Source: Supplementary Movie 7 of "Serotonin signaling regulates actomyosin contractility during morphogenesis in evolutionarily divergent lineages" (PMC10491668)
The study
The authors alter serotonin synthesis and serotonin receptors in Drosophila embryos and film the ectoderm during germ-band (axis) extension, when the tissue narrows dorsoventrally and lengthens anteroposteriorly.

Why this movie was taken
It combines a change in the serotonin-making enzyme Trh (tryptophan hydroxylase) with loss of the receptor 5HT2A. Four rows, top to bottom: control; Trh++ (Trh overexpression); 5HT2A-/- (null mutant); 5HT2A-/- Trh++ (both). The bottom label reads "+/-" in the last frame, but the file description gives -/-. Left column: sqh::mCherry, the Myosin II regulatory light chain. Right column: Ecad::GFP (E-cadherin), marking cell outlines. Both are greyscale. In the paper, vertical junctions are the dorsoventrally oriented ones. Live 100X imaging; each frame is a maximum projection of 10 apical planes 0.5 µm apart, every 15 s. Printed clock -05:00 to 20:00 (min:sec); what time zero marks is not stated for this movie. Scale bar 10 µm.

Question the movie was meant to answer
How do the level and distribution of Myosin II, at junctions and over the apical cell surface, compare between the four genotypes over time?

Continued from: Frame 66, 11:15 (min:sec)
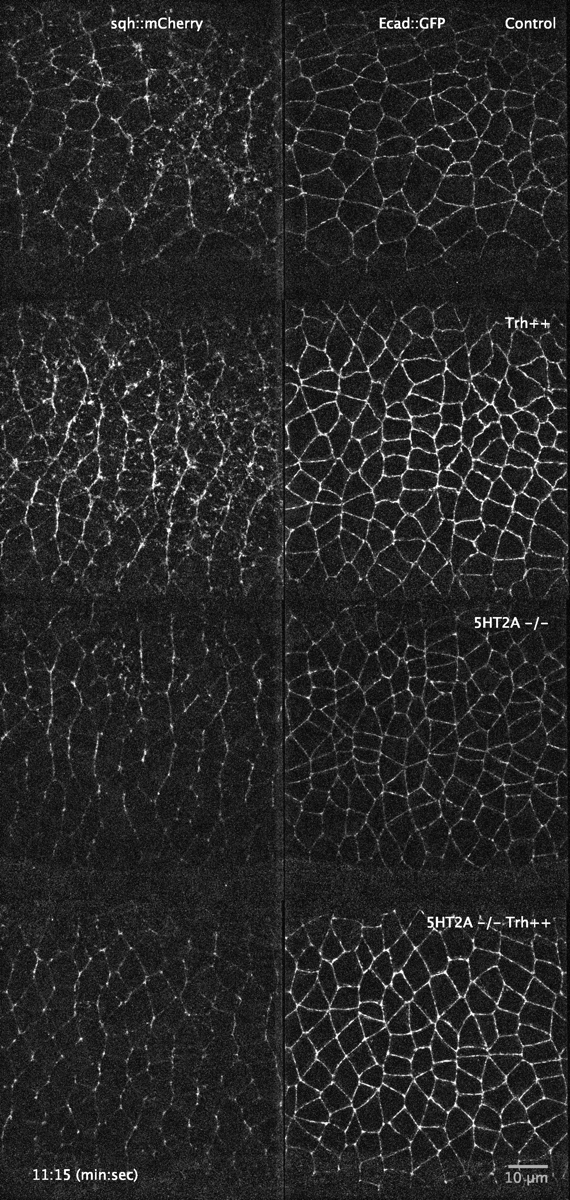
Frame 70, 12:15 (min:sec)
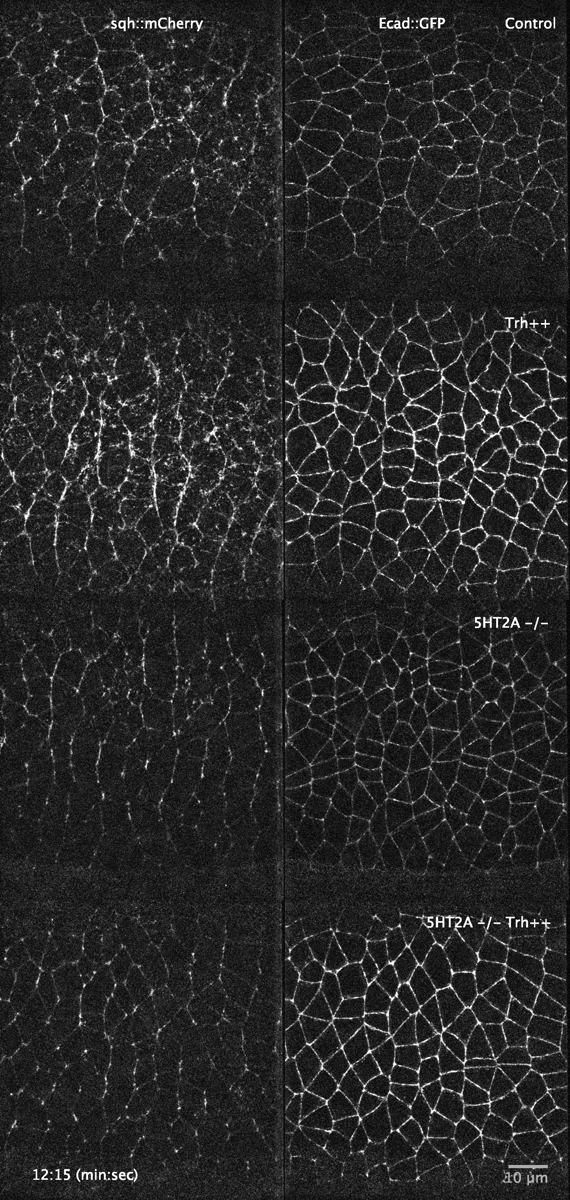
Trh++ cells hold their junctional Myosin II steady while the medial pool continues to grow. Several beaded lines in the middle of the field thicken into strong cable segments by 12:15, but cables toward the edges thin, so the total on vertical junctions hardly changes. Clusters meanwhile become denser between the cables. Renewed assembly at junctions or capture of medial Myosin II could each explain the local thickening, but the medial rise shows that cables are not being built at the expense of the medial meshwork.

Control cells keep short junctional runs and scattered speckle with no clear trend. Their E-cadherin dims near 12:00, so a small focus change may hide a little signal. In 5HT2A-/- and the double, thin lines and vertex spots flicker without a lasting gain, leaving the receptor requirement unchanged.

In Trh++, cells in the E-cadherin ladder look flatter dorsoventrally, with their cross-contacts closer together. This probably reflects shortening of the vertical contacts under cable tension. Nearby contacts remain kinked, so tension is still uneven, while the new anteroposterior contact made near 07:30 has lengthened to 3–4 µm, so at least one exchange in this embryo has held.

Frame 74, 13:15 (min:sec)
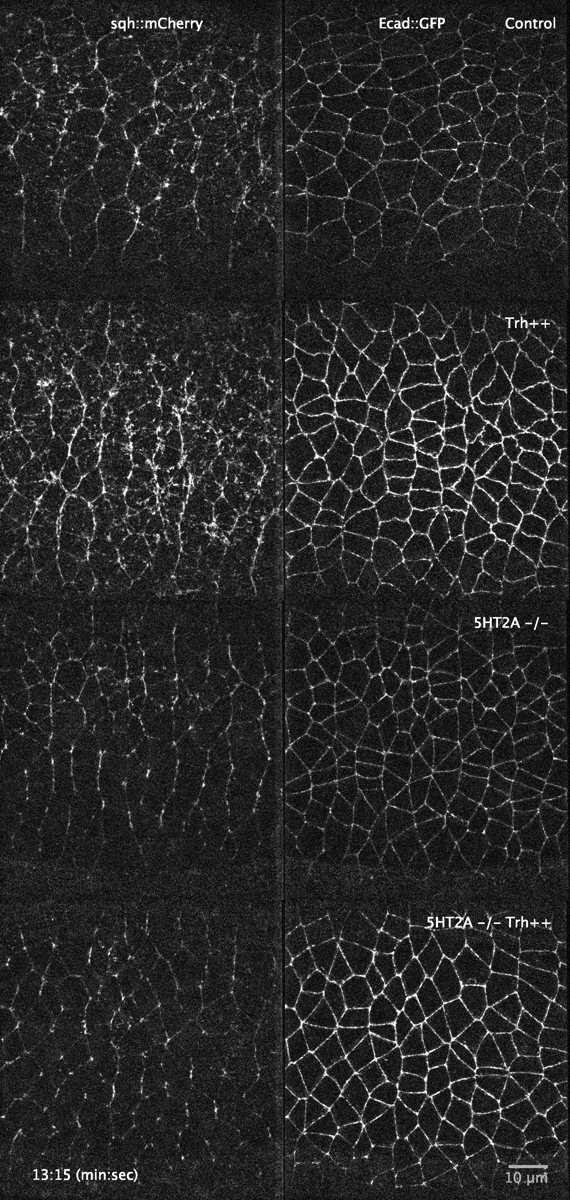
Medial Myosin II in the Trh++ ectoderm is pulsing cell by cell as its overall amount climbs. Over this minute one compact focus disperses, while in a nearby cell loose speckle gathers into a dense new focus that is clear by 13:00 and persists at 13:15. Gathering this fast fits a contracting actomyosin meshwork, though local Rho1–Rok activation could also contribute. Pulses last about 15–30 seconds in both Trh++ and control, so extra Trh goes with stronger pulses, not slower ones. In the middle of the field strong cable segments become beaded again, while vertical chains on one side stay more continuous and the junctional average rises slightly. The broad swings described earlier are therefore probably sums of pulses that are only loosely synchronised.

Control cells keep short vertical runs as medial speckle thins on one side. In 5HT2A-/-, thin lines persist. The double gains a few medial spots in one small area, far below Trh++, so apical pulsing may not be wholly absent, but extra Trh still does not rescue it.

In Trh++, E-cadherin ladders remain flat and nearby contacts wavy, with several many-cell vertices still unresolved.

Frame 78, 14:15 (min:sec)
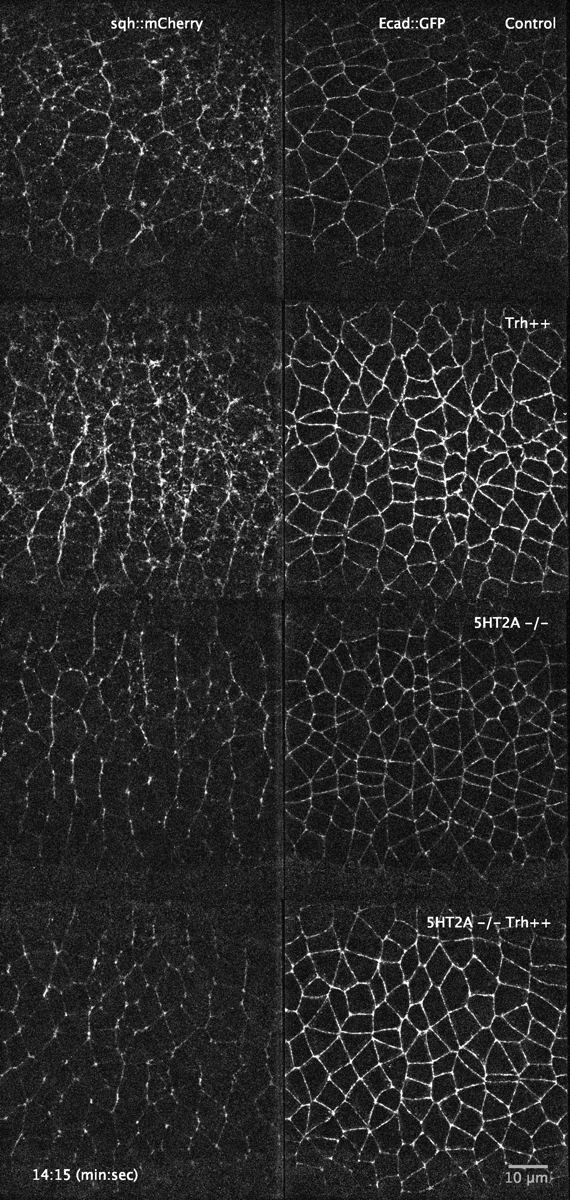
Trh++ cells are replacing one medial pulse with others while their vertical cables hold. The dense focus present at 13:15 breaks up within about 15–30 seconds; clusters then crowd between two central cables, and by 14:15 these have loosened into finer speckle spread over more cells. The medial total therefore rises although individual foci vanish. The cables look more beaded but stay regularly spaced, aligned and as strong on average. Foci thus turn over faster than cables, probably because junctional anchoring and tension stabilise Myosin II there, although its motor activity is not measured here.

Control cells spread fine medial speckle on one side with little change in either pool, so the two embryos are not pulsing in step, and a single time point can misstate their difference.

In the double, the medial spots noted at 13:15 fade and only thin lines and short brighter segments remain, so they were no rescue. 5HT2A-/- cells strengthen one beaded vertical chain locally, with a few spots beside it, again showing bias without much medial activity; their junctional Myosin II now exceeds the double's.

Trh++ E-cadherin ladders persist beside wavy contacts.

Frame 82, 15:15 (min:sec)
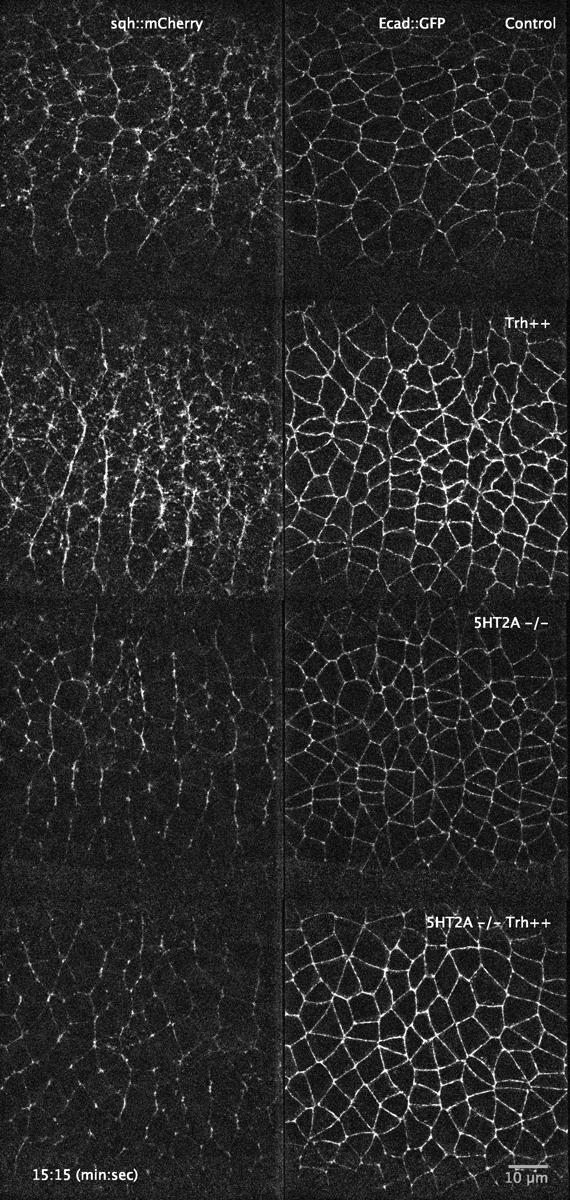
Trh++ cells reach their strongest medial Myosin II of the movie so far, then settle, while their vertical cables hold. Clusters crowd between the central cables from 14:30 and peak near 15:00, then thin, and by 15:15 long, nearly continuous chains stand out, especially on the side with fewer clusters, although the junctional average has hardly moved. One dense focus beside a cable lasts about 15–30 seconds, leaving mainly a beaded junctional line. Medial Myosin II may have been captured at the junction, but local turnover would look similar. The cables' steadiness through this flare supports junctions being the longer-lived pool.

Control cells raise both pools together: medial speckle increases as short vertical chains strengthen. In 5HT2A-/-, one thin chain stays strong beside a few spots; the double loses its brightest segments, so extra Trh still does not rescue Myosin II.

In Trh++, many E-cadherin contacts converge on one vertex throughout the minute, a rosette-like arrangement that has not resolved, and contacts in the nearby cell group remain kinked. 5HT2A-/- cells show as many such vertices or more, so cells can be drawn into rosettes with little Myosin II, and slow resolution is not special to extra Trh.

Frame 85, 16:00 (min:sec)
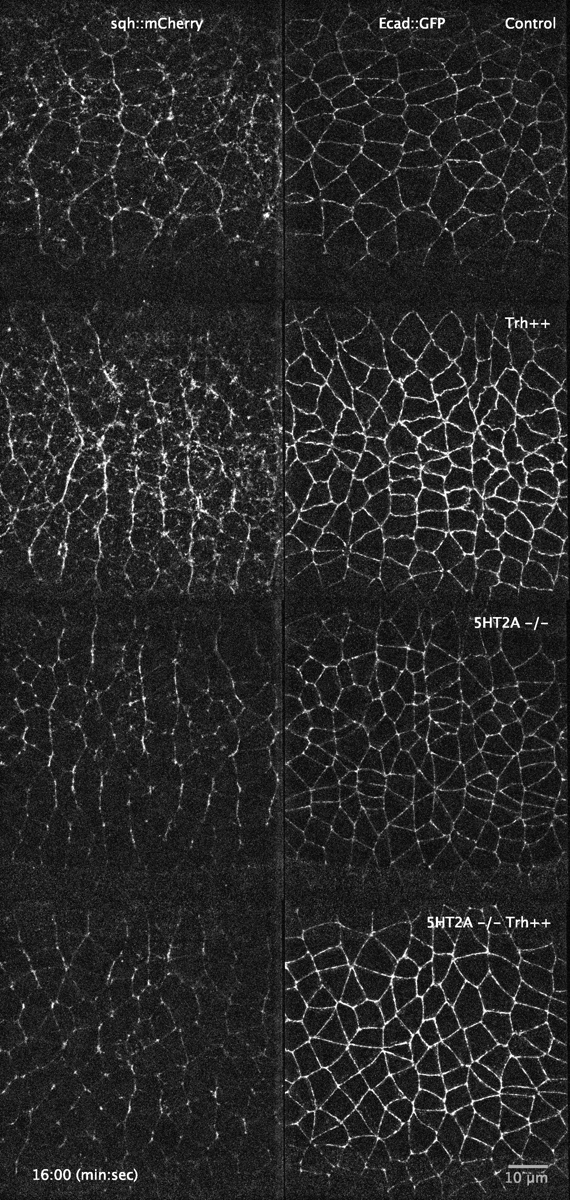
Trh++ cells are turning over both Myosin II pools, and the long cables at 15:15 do not hold everywhere. Within 45 seconds the dense clusters between the central cables thin and several cables become beaded, though one side keeps strong chains. Toward one dorsoventral edge of the field, a new focus gathers and persists at 16:00. Myosin II also outlines one cell nearly all round, so its bias toward vertical junctions is strong but not absolute.

Control cells keep their vertical Myosin II and gain it on one side, where chains lengthen, while fine medial speckle persists on the other. In 5HT2A-/-, thin chains continue to strengthen slowly without a comparable medial flare; the double flickers weakly, so extra Trh still does not rescue.

In Trh++, a crumpled E-cadherin contact compacts into a short bright segment, probably as slack membrane is gathered or removed while the contact shrinks. Cross-contacts in the neighbouring ladder draw toward a shared vertex, suggesting continued vertical-junction shortening. The earlier rosette-like vertex remains unresolved: shrinkage is visible there, but elongation of a new contact is not.

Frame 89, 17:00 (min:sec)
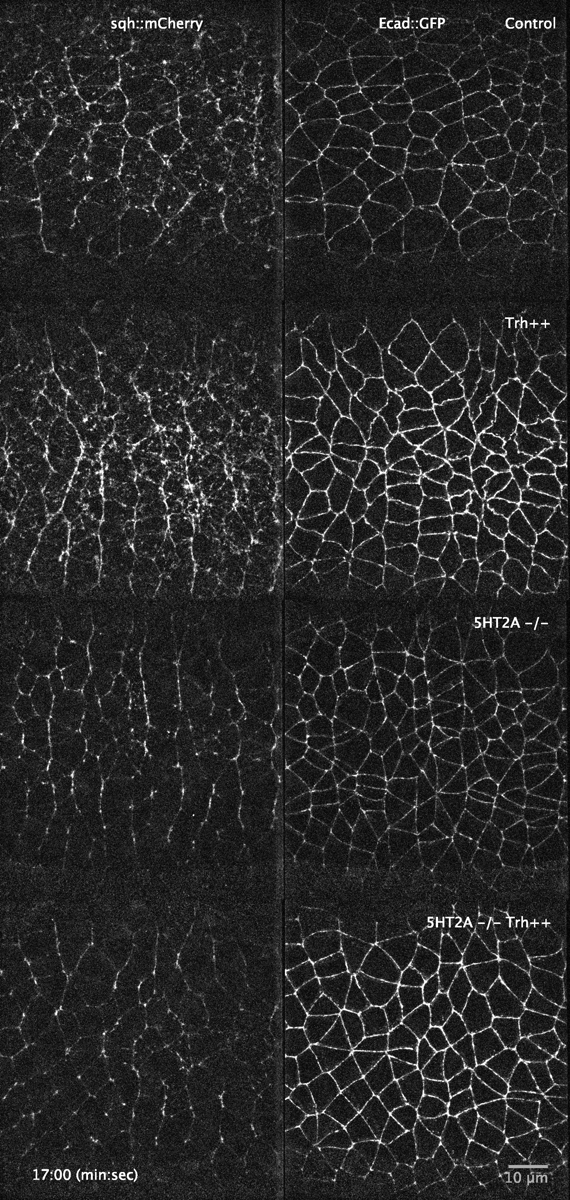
Medial Myosin II in Trh++ cells is moving from one pulse site to another. The focus near one dorsoventral edge peaks at 16:15, draws out along the adjacent vertical line at 16:30 and is gone by 16:45, so it lasted well under a minute once dense. Capture by the junction fits this sequence, but local turnover is not excluded. Meanwhile clusters gather around one central cable and stay dense at 17:00. That cable remains thick while several neighbours thin, so a medial flare need not cost the adjacent junction its Myosin II.

Control cells flare medially only in a few cells at 16:15–16:30, while a vertical chain running through several cells holds throughout. 5HT2A-/- cells hold thin chains; the double fades, then recovers faint lines, without a comparable medial flare, so extra Trh still does not rescue.

In Trh++, the converging E-cadherin cross-contacts now meet at a second rosette-like vertex, fitting continued vertical-junction shrinkage. The earlier rosette remains unresolved, and contacts among nearby small cells stay wavy.

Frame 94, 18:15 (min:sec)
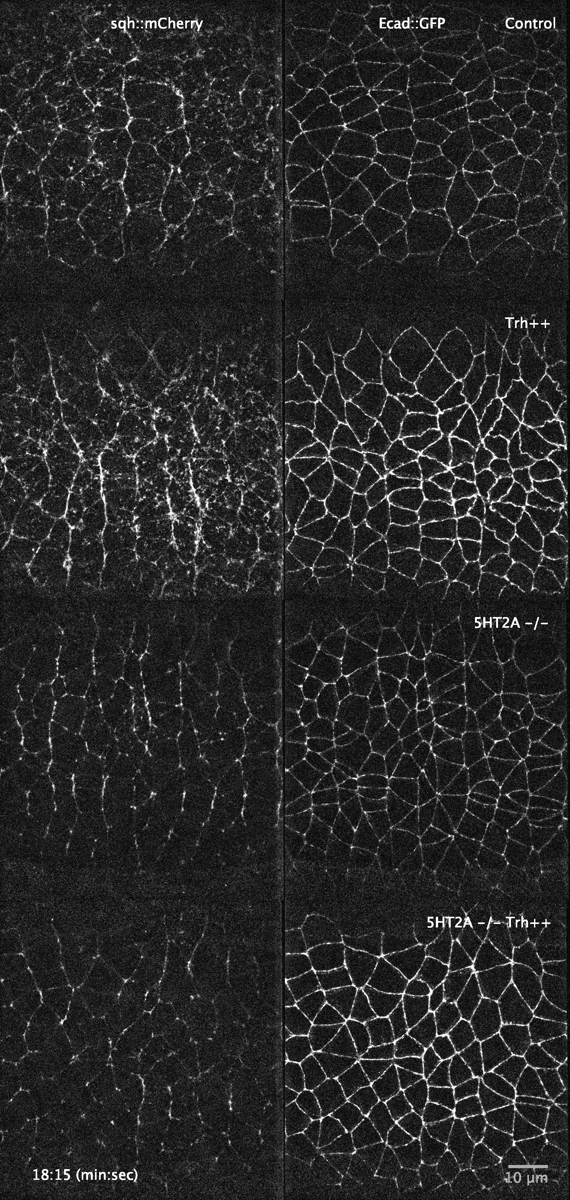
Trh++ cells are converting a medial flare into stronger vertical cables at the same site. Myosin II clusters crowd around the central cables at 17:00–17:15, narrow toward the junctional lines by 17:30–17:45, and leave two thick, more continuous cables by 18:00–18:15, with finer speckle between them. Because clusters thin as the adjacent cables thicken, capture of medial Myosin II is plausible, although renewed Rho1–Rok activation at junctions could look the same. The gain is local: some cables to one side thin meanwhile.

Control cells also flare, with a compact focus at 18:00 that is largely replaced by a junctional line at 18:15. One cell there carries Myosin II on a cross-contact too, so control bias is also incomplete. 5HT2A-/- cells keep beaded vertical chains, and the double fades slightly; neither flares, so extra Trh still does not rescue.

In Trh++, E-cadherin contacts among small cells look somewhat less crumpled, probably as slack is removed or pulled taut, but the rosette-like vertices remain unresolved.

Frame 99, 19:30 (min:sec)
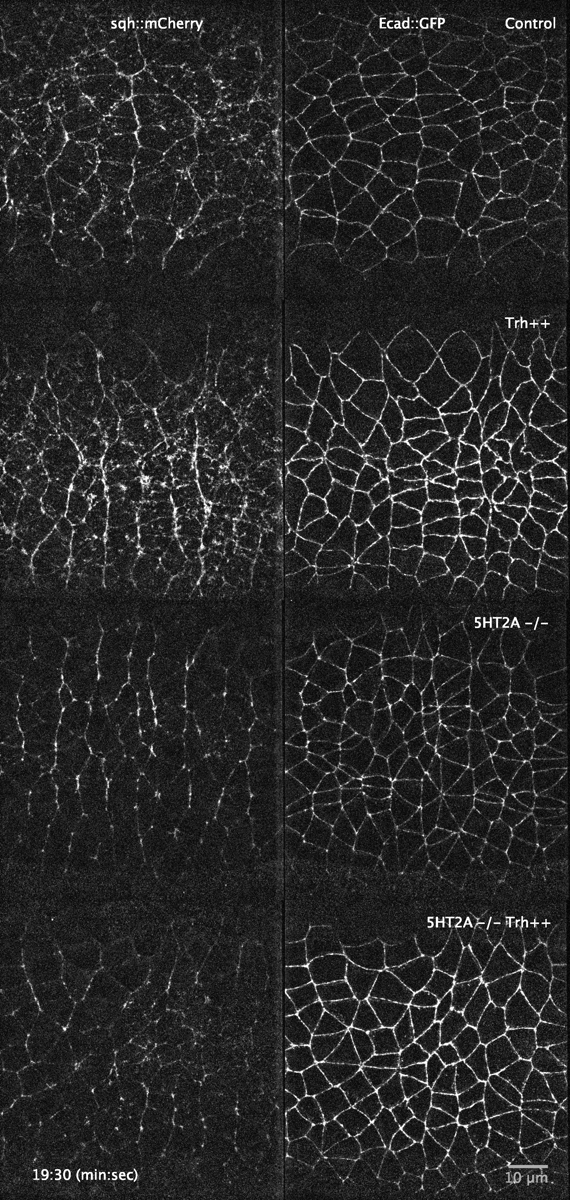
Double-genotype cells now show their clearest medial Myosin II activity so far. From 18:45, fine speckle spreads under the apical surfaces of a group of cells and is still there at 19:30, with the medial signal well above its earlier level, while several of their junctional segments fade. Medial pulsing therefore does not strictly require 5HT2A. The speckle stays far below Trh++, and junctions gain nothing, so this is at most weak, local activity, perhaps from other GPCR inputs to Rho1. 5HT2A-/- cells keep thin chains, one briefly stronger, without such speckle.

In Trh++, clusters crowd against one vertical cable, which is thickest at 18:45–19:00, then thins but stays continuous as the clusters disperse. Another compact focus gathers beside a neighbouring cable by 19:15 and persists. Control cells add medial speckle while one long vertical chain, crossing several cells, stays strong from 18:30 to 19:30. Long-lived cables are thus not confined to extra Trh.

In Trh++, E-cadherin rosette-like vertices and flat ladder cells persist.

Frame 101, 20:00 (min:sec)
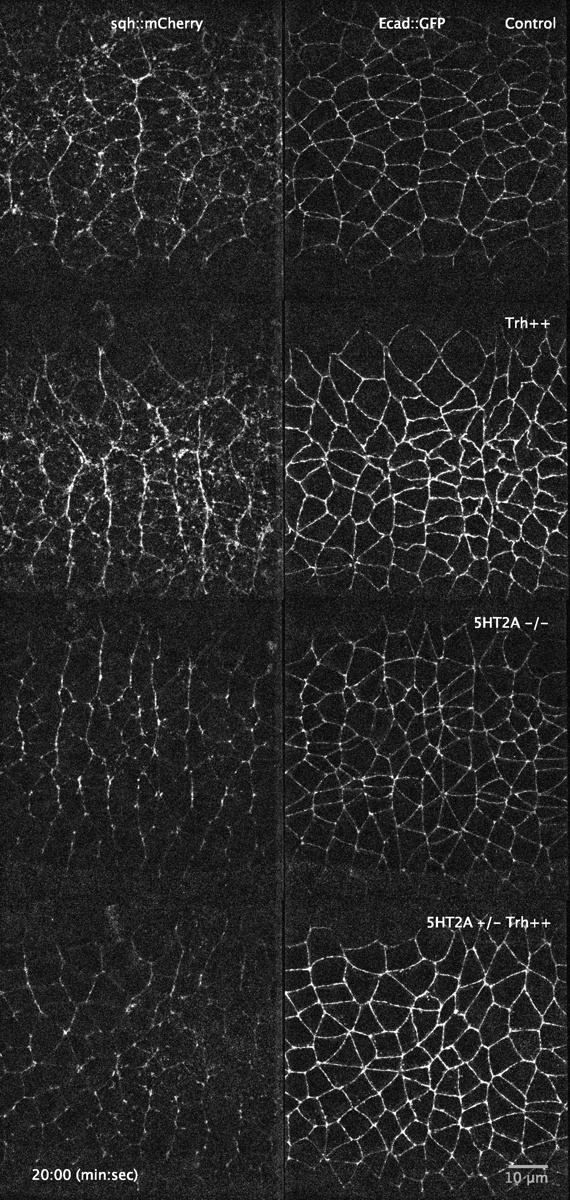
Trh++ cells end the movie still cycling medial Myosin II while their vertical cables persist. The compact focus beside a central cable disperses by 19:45, and by 20:00 that junction carries a more continuous line, fitting capture or local reassembly. Meanwhile clusters gather between two neighbouring cables nearer one dorsoventral edge and remain dense at 20:00. Some Myosin II also links cables along cross-contacts.

Control cells keep one long vertical chain amid medial speckle. 5HT2A-/- cells hold thin, slightly fainter chains, and the double's fine medial speckle persists to the last frame without strengthening its junctions.

Across the movie, extra Trh goes with more Myosin II on vertical junctions from early on and more medial Myosin II only after about 10:00. Receptor loss leaves about half the control amount on vertical junctions, with bias retained, and far less in the medial pool. This fits serotonin setting Myosin II amount largely through 5HT2A, with one embryo per genotype and assuming the double is truly -/-. In Trh++, contacts remain kinked and rosette-like vertices unresolved, though at least one exchange has gone to completion, as in control. More Myosin II has not meant faster extension than control.

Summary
The ectoderm extends by contracting junctions: Rho1–Rok-activated Myosin II shortens vertical contacts, while a medial meshwork pulses under the apical surface. At -05:00 cells are stretched dorsoventrally, most in the two receptor-loss genotypes, and convergence is already under way in control and Trh++. Trh++ cells build vertical cables early, with about 40% more junctional Myosin II than control from 01:30 to 15:15; control chains are shorter, and receptor-loss cells gain thin vertical lines slowly. Medial Myosin II is about equal in Trh++ and control until about 10:00, then climbs in Trh++ to a peak near 15:00. Individual pulses last about 15–30 seconds in both, and the two pools do not alternate regularly. The double shows faint medial speckle from 18:45 to the end. E-cadherin outlines remodel from about 04:30. One neighbour exchange can be followed to completion in Trh++ (closed by 05:45, new contact by 08:30) and one in control (new contact by 11:15). Rosette-like vertices and ladders of flat cells form in Trh++ and, as abundantly, in 5HT2A-/-.

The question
The movie answers this partly. On vertical junctions the order is Trh++, control, then both receptor-loss genotypes at roughly half of control (10:30, 20:00). In the medial pool, Trh++ exceeds control only in the second half, while 5HT2A-/- and the double carry a third or less of control for most of the movie, so receptor loss hits the medial pool harder. Extra Trh produces no visible rescue without the receptor, consistent with 5HT2A acting downstream of serotonin to set Myosin II amount while other cues supply vertical bias. Over the movie the tracked tissue lengthens about 1.8-fold in control and Trh++, 1.6–1.7-fold in the double and about 1.4-fold in 5HT2A-/-. In the study's separate Trh++ movie (Movie 5) the junctional excess is not visible but a late medial excess is; its separate 5HT2A-/- movie (Movie 2) repeats the loss in both pools. One embryo per genotype, differences in stage and depth, brightness read from displayed images and the final "+/-" label limit the conclusion.

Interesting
First, Trh++ junctions stay kinked near small cells despite abundant Myosin II (16:00, 20:00). Medial contraction may outpace membrane removal, or tension may be unbalanced. The kinks are clear, their cause uncertain; laser ablation and endocytosis imaging could test this.

Second, E-cadherin starts alike in control, Trh++ and the double but becomes nearly twice as bright as control in both Trh++ genotypes by 15:15, and a smaller late excess appears in Movie 5. Serotonin might affect adhesion through another receptor. Yet the control embryo of Movie 2 is brighter than any of these, so reporter dose or display could explain it. Confidence is low; matched-dose quantification and loss of other serotonin receptors would test it.

Third, 5HT2A-/- junctions keep strengthening until about 17:00, overtake the double near 11:00 and finish about a fifth brighter, while the double levels off from about 06:00 and fades late. Yet the double lengthens more. Junctional Myosin II level alone therefore does not predict extension here; pulling by neighbouring tissue, or differences between embryos, could account for it. The crossover is measured, but confidence in a genotype effect is low; replicate, stage-matched movies and removal of another receptor in the double could decide.

